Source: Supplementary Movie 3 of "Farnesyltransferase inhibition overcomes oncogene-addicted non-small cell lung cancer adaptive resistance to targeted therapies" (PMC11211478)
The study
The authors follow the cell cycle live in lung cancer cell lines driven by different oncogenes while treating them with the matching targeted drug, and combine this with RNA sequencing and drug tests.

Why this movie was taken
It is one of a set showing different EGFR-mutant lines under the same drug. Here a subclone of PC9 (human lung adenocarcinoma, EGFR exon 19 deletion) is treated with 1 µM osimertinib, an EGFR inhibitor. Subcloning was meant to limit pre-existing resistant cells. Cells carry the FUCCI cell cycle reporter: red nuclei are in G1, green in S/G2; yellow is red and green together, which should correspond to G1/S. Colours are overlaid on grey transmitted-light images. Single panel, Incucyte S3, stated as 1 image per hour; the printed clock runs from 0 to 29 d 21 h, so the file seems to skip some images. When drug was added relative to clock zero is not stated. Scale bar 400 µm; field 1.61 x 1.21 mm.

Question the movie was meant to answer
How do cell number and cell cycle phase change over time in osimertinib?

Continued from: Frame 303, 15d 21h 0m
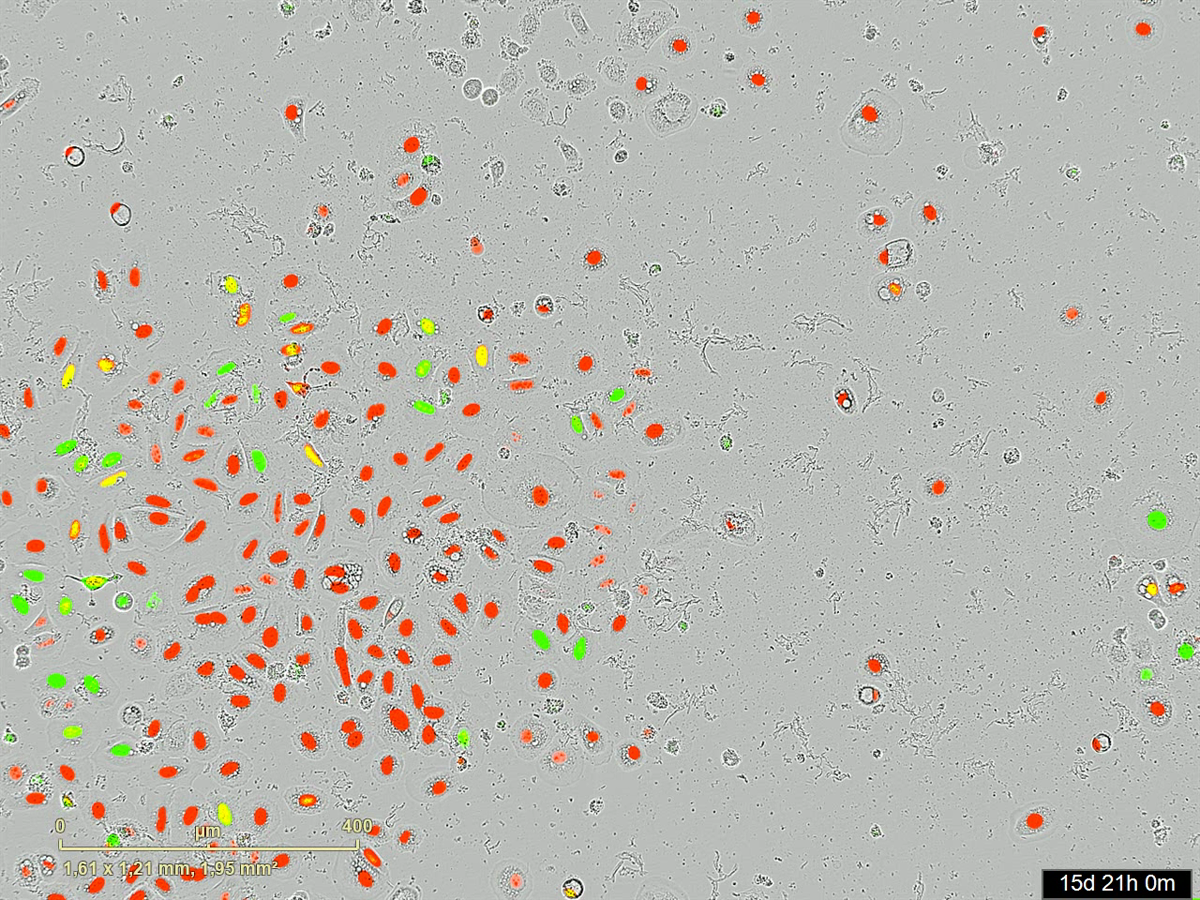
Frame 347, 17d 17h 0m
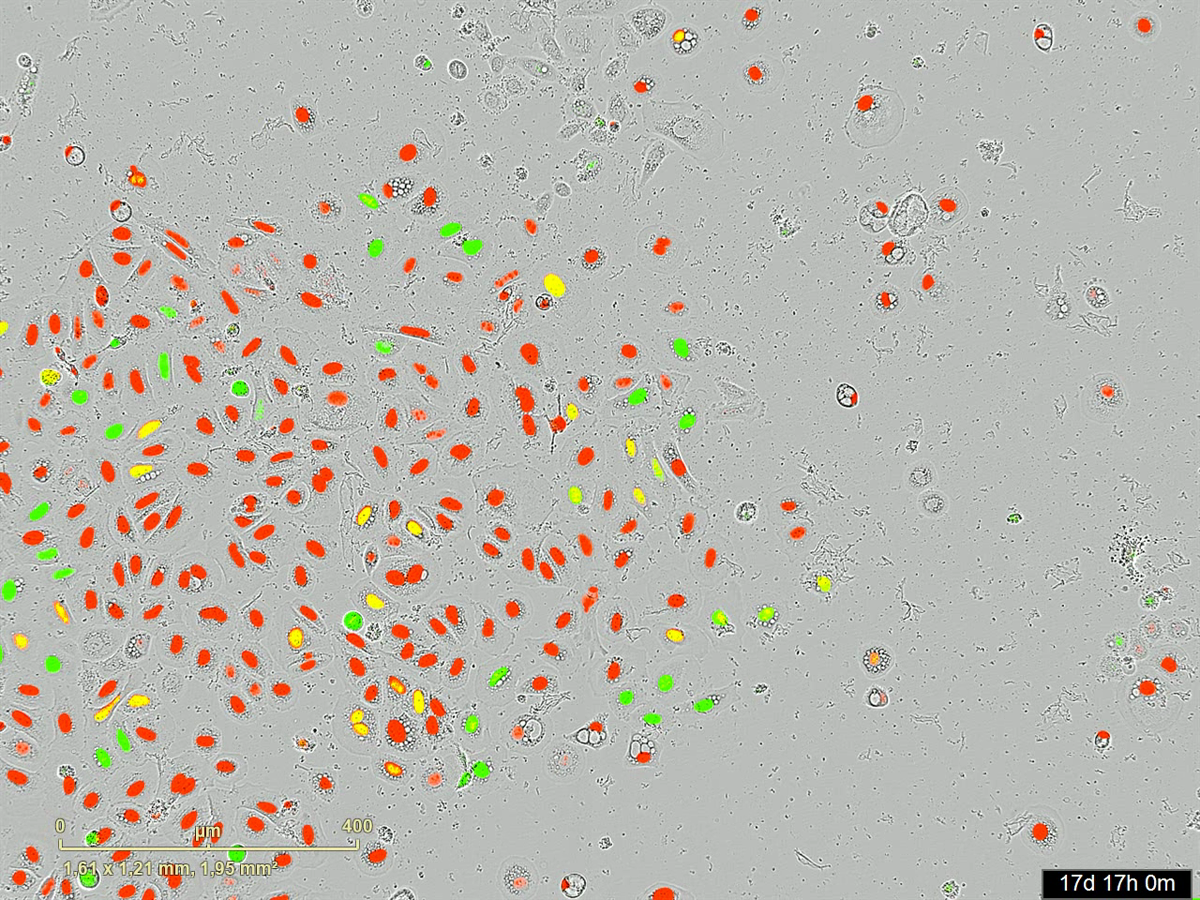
The colony keeps growing under presumed continuing EGFR inhibition, from about 200 to roughly 270 labelled nuclei, and its margin advances into open space. At the free edge away from the field border, S/G2 nuclei gather by 16d 11h and several geminin-positive cells round up at 16d 19h. Faint G1 nuclei follow at 17d 3h, and double-positive and S/G2 nuclei return by 17d 17h, so some edge cells cycle in about a day. Tight rounded pairs lacking reporter support completed divisions.

The packed G1 interior is not permanently arrested: double-positive nuclei increase there from 17d 3h, and a rounded geminin-positive cell sits among them now. Debris fell between 16d 11h and 16d 19h, probably from a medium change, so fresh nutrients or growth factors may have helped; loosening as the margin spread is another possibility.

Most isolated survivors stay in G1. One distant S/G2 cell apparently fragmented by 17d 3h, showing that cell cycle entry alone does not secure regrowth. The unlabelled upper group is spreading.

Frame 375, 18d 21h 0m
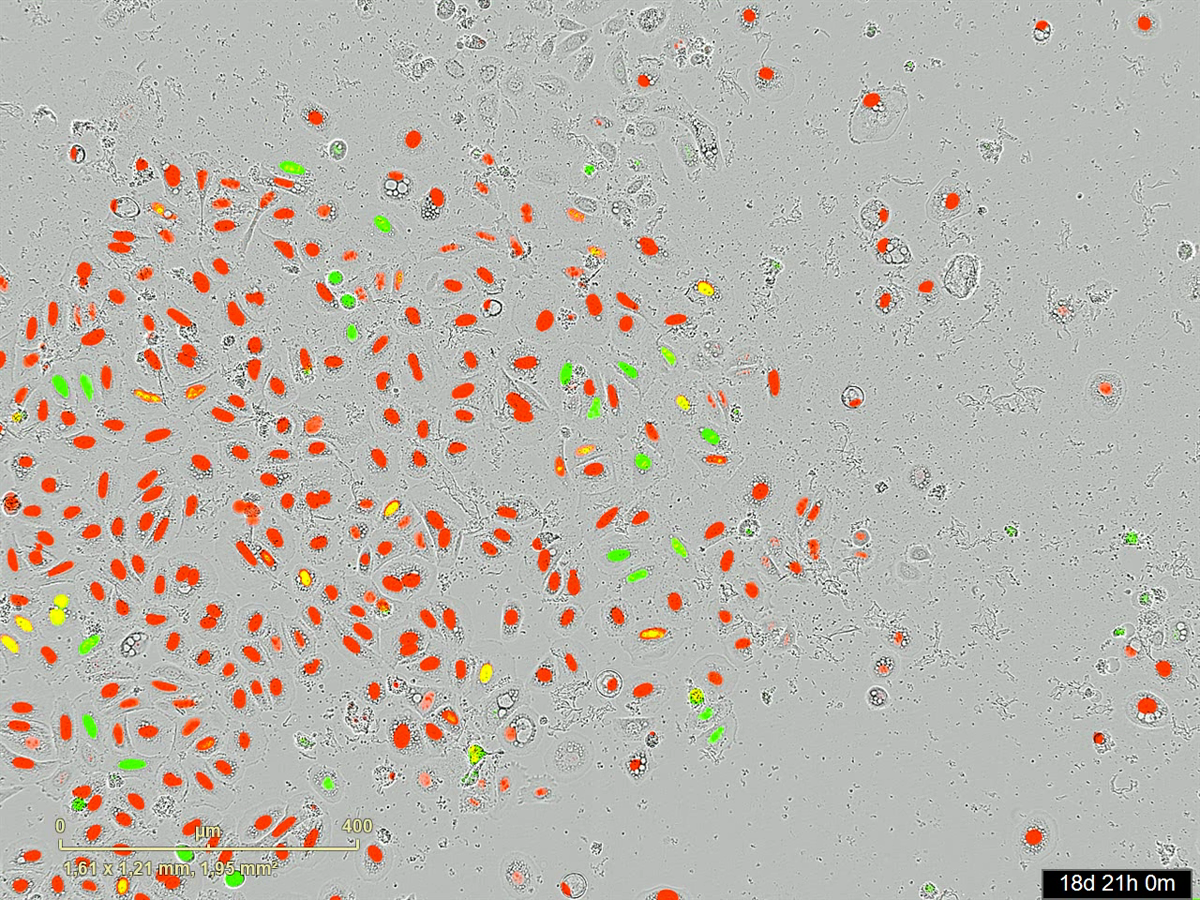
The colony's growth now appears to be limited mainly by entry into S phase, since cells that pass the G1 block go on to divide within the day. Along the upper outer margin, G1 nuclei became double-positive by 17d 23h and mostly S/G2 by 18d 7h, when a geminin-positive cell rounded up. Faint, clustered G1 nuclei replaced them by 18d 15h, and their Cdt1 signal has since strengthened. An adjacent patch repeated this about eight hours later. Such local timing probably reflects shared ancestry or local signals; one medium change would not easily explain the stagger.

The G1 interior can also divide: two neighbouring double-positive cells became S/G2 by 18d 3h, and faint G1 nuclei took their place over the next eight hours. Most interior cells nevertheless stay in G1, possibly because weak residual ERK signalling and crowding rarely permit RB inactivation.

Labelled nuclei rise to a little over 300, and new faint pairs extend the front facing open space. The mostly unlabelled upper group also grows, while distant survivors remain mainly in G1.

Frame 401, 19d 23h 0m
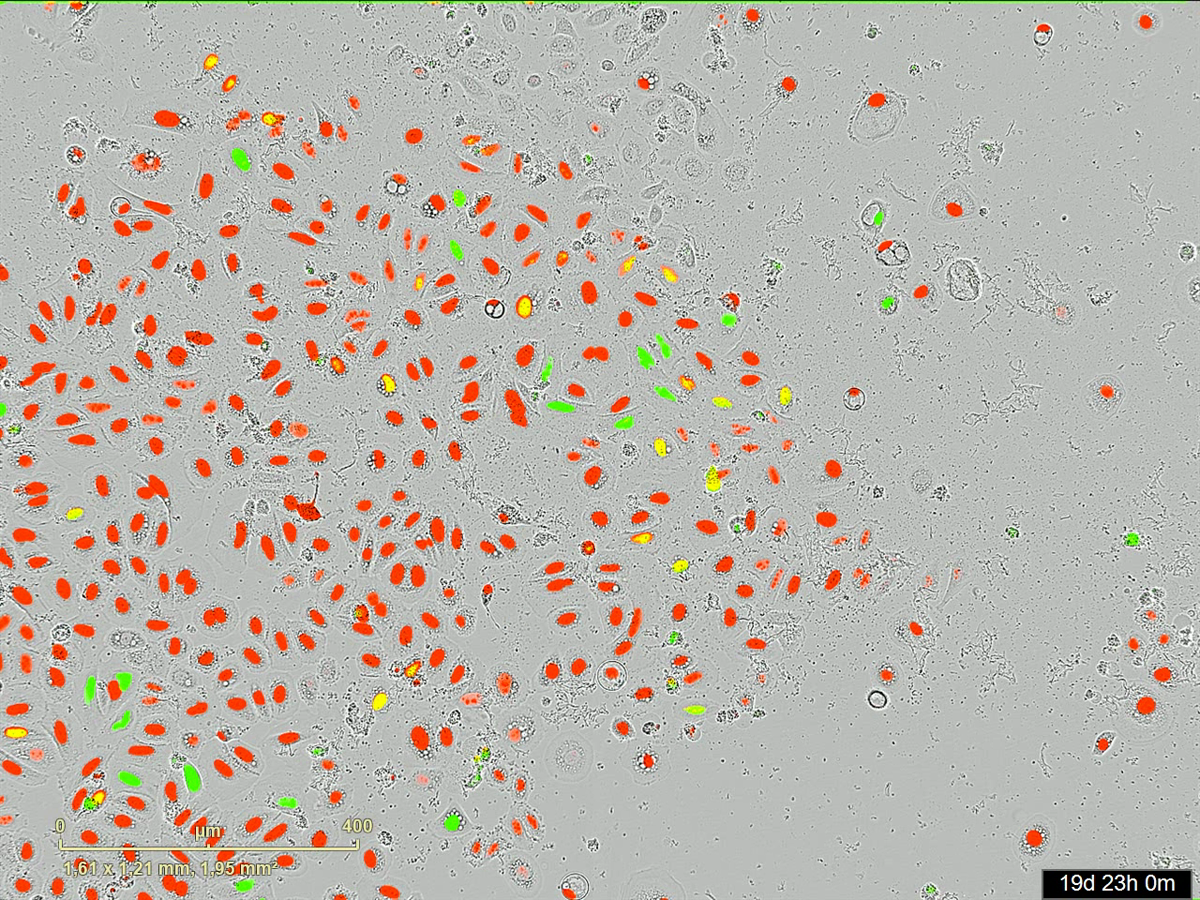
The colony's margin completed another round of division, and one patch shows that daughters can re-enter S phase promptly under presumed continuing drug. Beside the unlabelled group, nuclei that were faintly G1 yesterday became double-positive by 19d 7h and mostly S/G2 by 19d 11h, and faint new G1 nuclei replaced them by 19d 15h, about a day after the previous set appeared. At the front facing open space, the same sequence ran later: rounded geminin-positive cells at 19d 19h gave way to faint clustered G1 nuclei by now. This further supports escape that persists through division, with restored ERK-cyclin D signalling a plausible but untested cause.

Most interior cells stay in G1, although at least one completed a cycle. Another Cdt1-positive interior cell has shrunk and darkened, probably dying.

Two isolated, vacuolated survivors have become S/G2, so vacuolation does not preclude S-phase entry; neither has visibly divided.

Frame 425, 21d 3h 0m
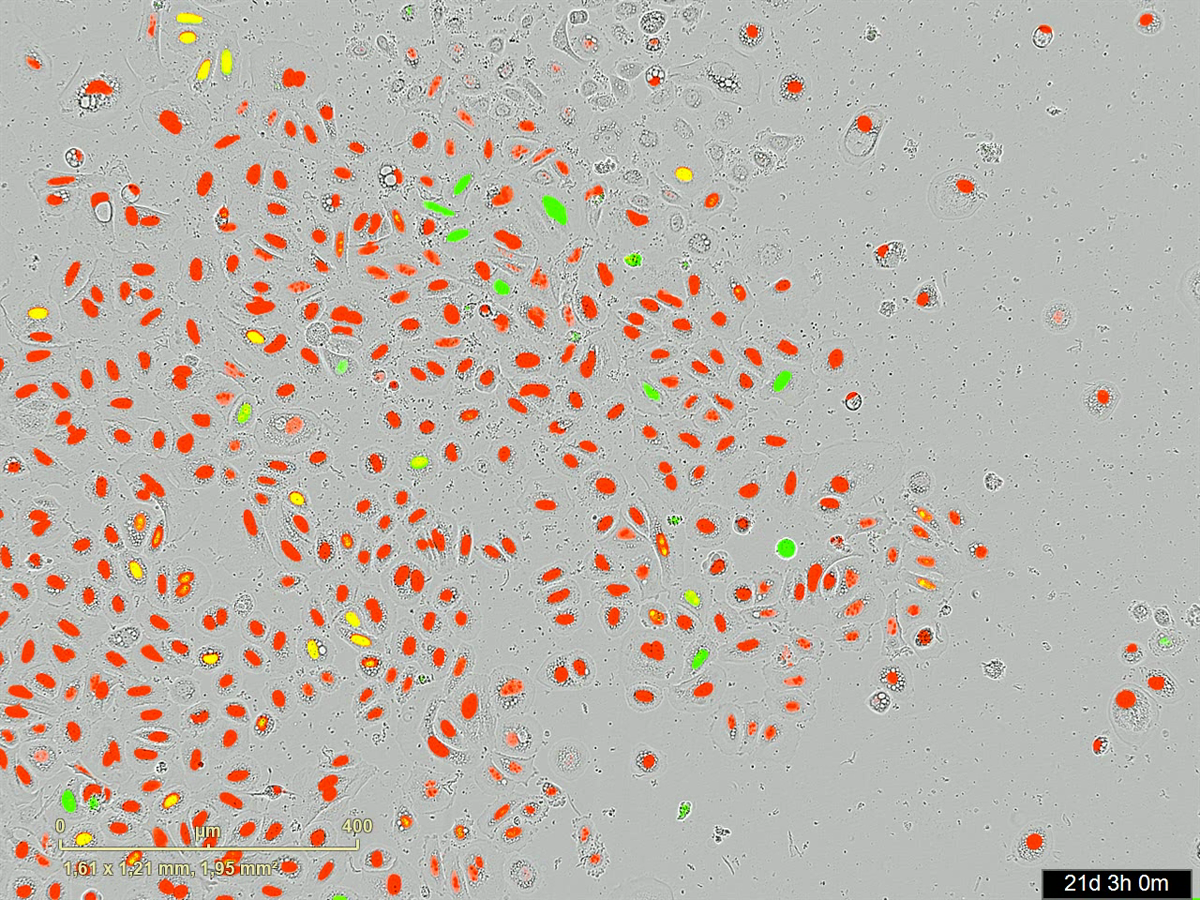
The colony's margin runs another cycle, and daughters along several edges re-enter S phase within about half a day of birth. At the tip facing open space, the faint G1 nuclei born around the previous frame became double-positive by 20d 7h and S/G2 by 20d 11h. Faint new G1 nuclei appeared from 20d 19h, and some are already double-positive, so this patch cycles in under a day with a short G1. Above the colony, two G1/S cells reached S/G2, one rounded up, and four double-positive nuclei, probably their daughters, now lie there. Such concordance suggests relatives inherit similar mitogenic signalling or cyclin D levels.

The upper and lower margins also divided, lifting labelled nuclei to roughly 400, while most interior cells stay in G1. Debris fell between 20d 19h and 20d 23h, probably a medium change, but these S-phase entries mostly preceded it.

Neither isolated S/G2 survivor left an evident daughter pair; one site now holds a granular, unlabelled body, favouring death.

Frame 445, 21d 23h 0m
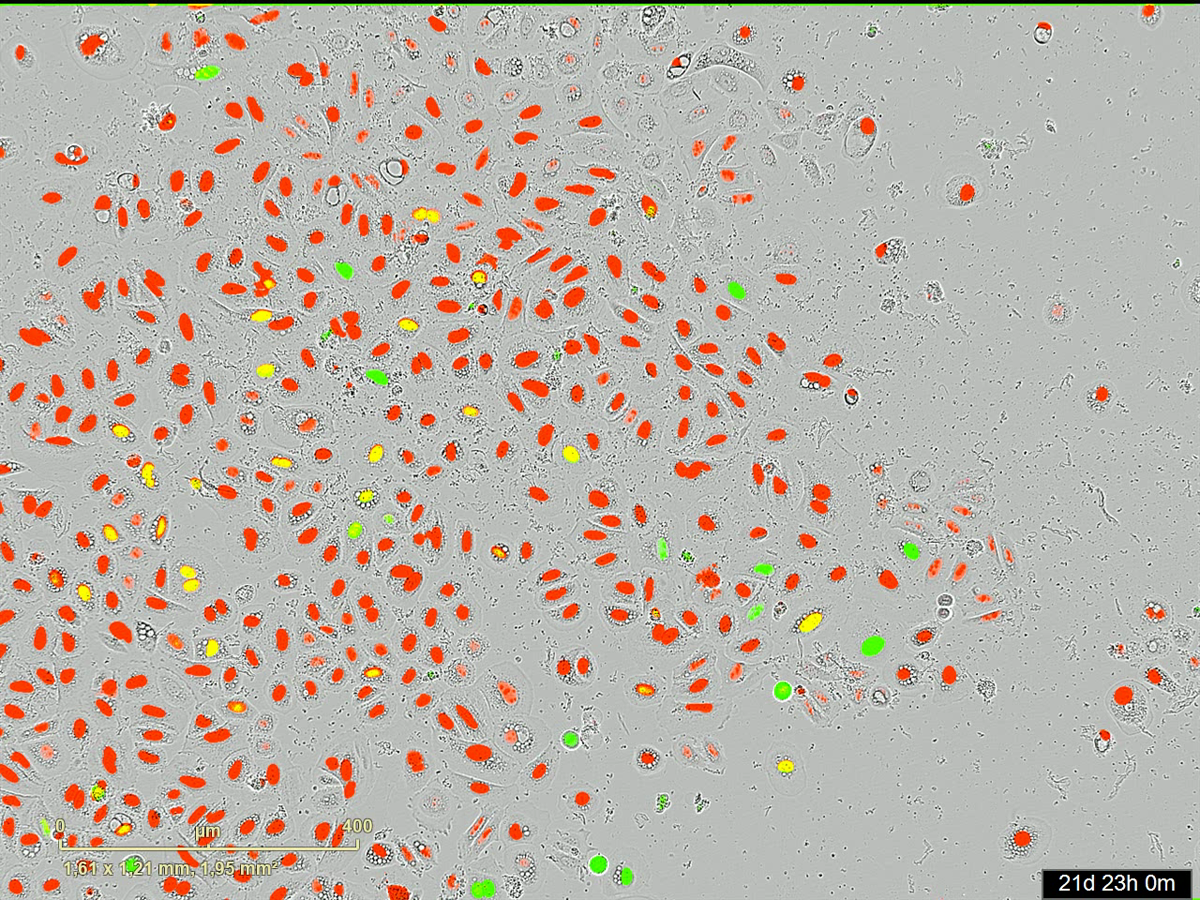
The colony's margin completes another largely synchronous round, while the interior passes through G1/S far more slowly. At the tip facing open space, nuclei already double-positive at 21d 3h were mostly S/G2 by 21d 11h, and faint new G1 nuclei appeared by 21d 19h, about a day after the last set. The lower edge runs a few hours later, with rounded geminin-positive cells there now. The four relatives above the colony also reached S/G2, and most were replaced by clustered G1 nuclei.

Inside, at least one double-positive nucleus stayed so for the full 20 hours, whereas margin nuclei usually lost most Cdt1 reporter within about eight. Its geminin reporter has escaped APC/C-Cdh1, but Cdt1 reporter is not being cleared; weak CDK2 activity or replication stress could explain this, so double-positive does not guarantee imminent division.

Granular debris has increased among the upper interior cells, so death continues within the colony as births lift it to roughly 450 labelled nuclei.

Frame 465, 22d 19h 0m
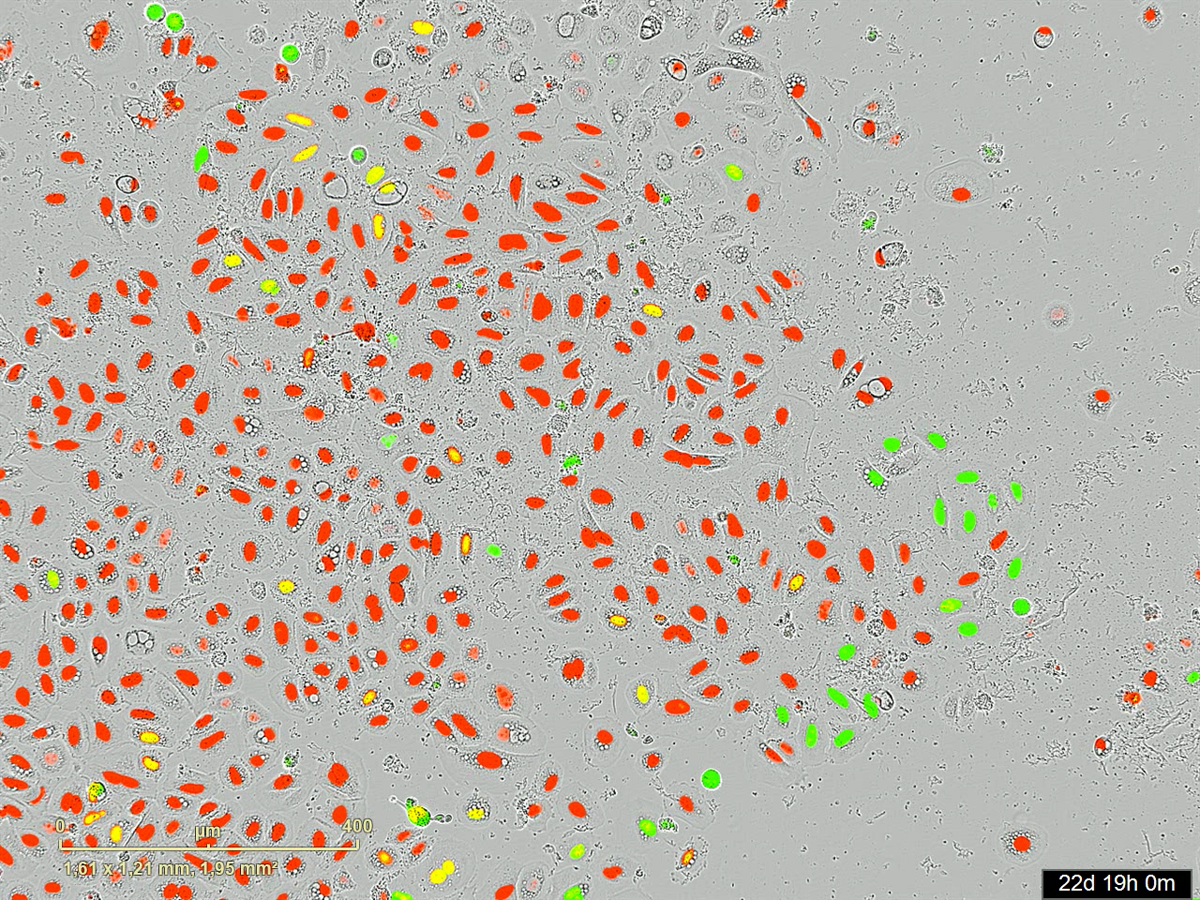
The colony's leading margin has passed through G1 together and is now massed in S/G2, ready for another round of division. At the tip, nuclei that were faintly G1 became double-positive from about 22d 7h and almost all S/G2 by now. The adjoining lower edge followed within a few hours, and one geminin-positive tip cell has rounded, probably entering mitosis. Their G1 again lasted about half a day, so rapid re-entry is being maintained across generations under presumed drug. Shared ancestry could explain the timing, though local growth signals remain possible.

Inside, passage is uneven. A double-positive pair became S/G2 by 22d 3h and disappeared by 22d 15h, with faint G1 nuclei there now, so it probably divided. Two others stayed double-positive for about 16 hours, supporting slow or stalled G1/S. Another geminin-positive cell stayed rounded for at least four hours, then only granular material was evident, suggesting death, possibly during mitosis.

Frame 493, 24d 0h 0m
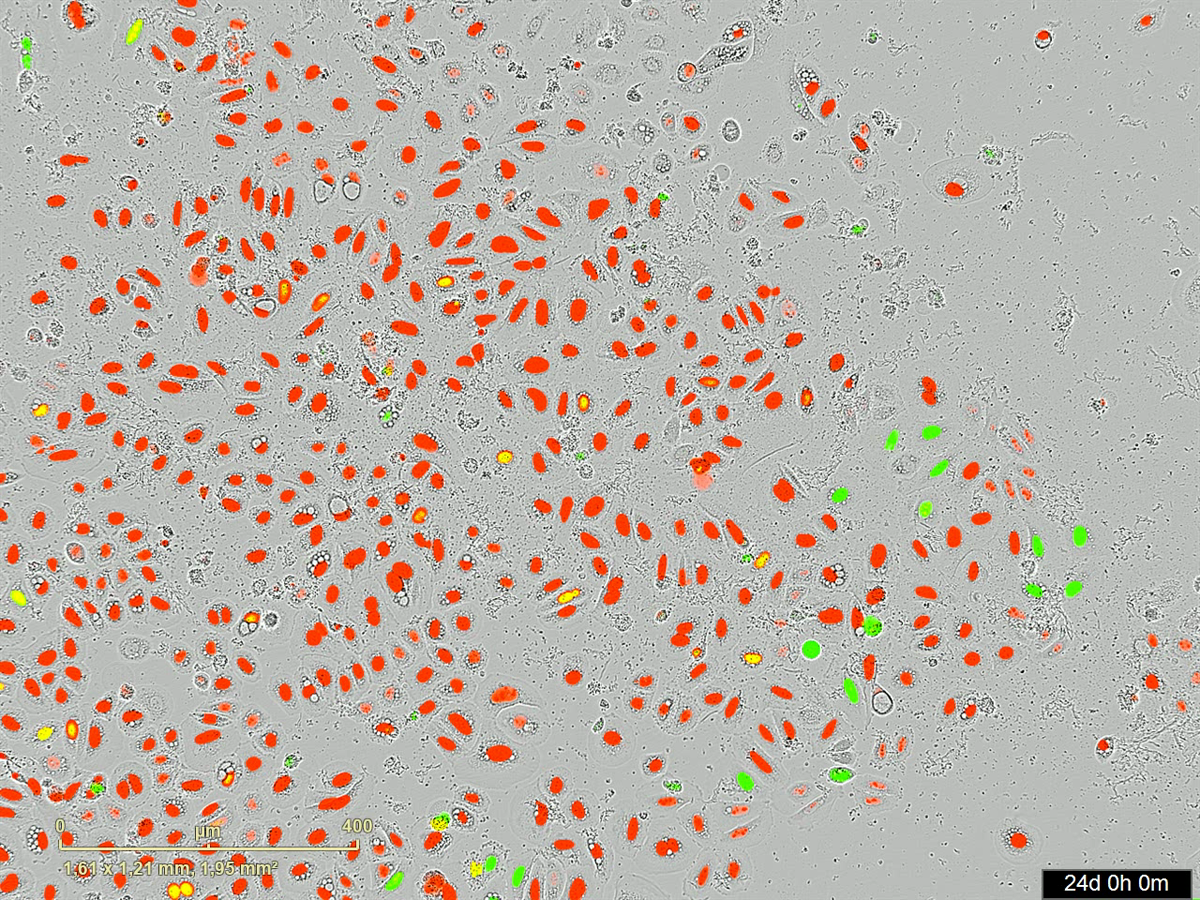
The colony's leading margin completes another full cycle under presumed drug, and some interior cells do too, slowly. The tip and lower-edge cells massed in S/G2 divided over the first eight hours, leaving clusters of faint G1 nuclei by 23d 3h. Many of these daughters were double-positive by 23d 9h and S/G2 by 23d 15h to 19h. Faint new pairs now mark another division, so the cycle takes about a day, with a G1 of roughly 6-10 hours. Synchrony is loosening: S/G2 nuclei persist beside newborn cells, and some probable daughters have strong Cdt1 signal and remain in G1, perhaps with too little inherited cyclin D or too much p21 or p27.

Just behind the lower edge, a nucleus stayed double-positive for at least 14 hours, reached S/G2 by 23d 15h, then gave way to faint G1 nuclei. Prolonged G1/S can therefore resolve into probable division.

Death continues: a G1 cell shrivelled into fragments, and an S/G2 cell retracted onto thin processes, probably becoming the granular body there now.

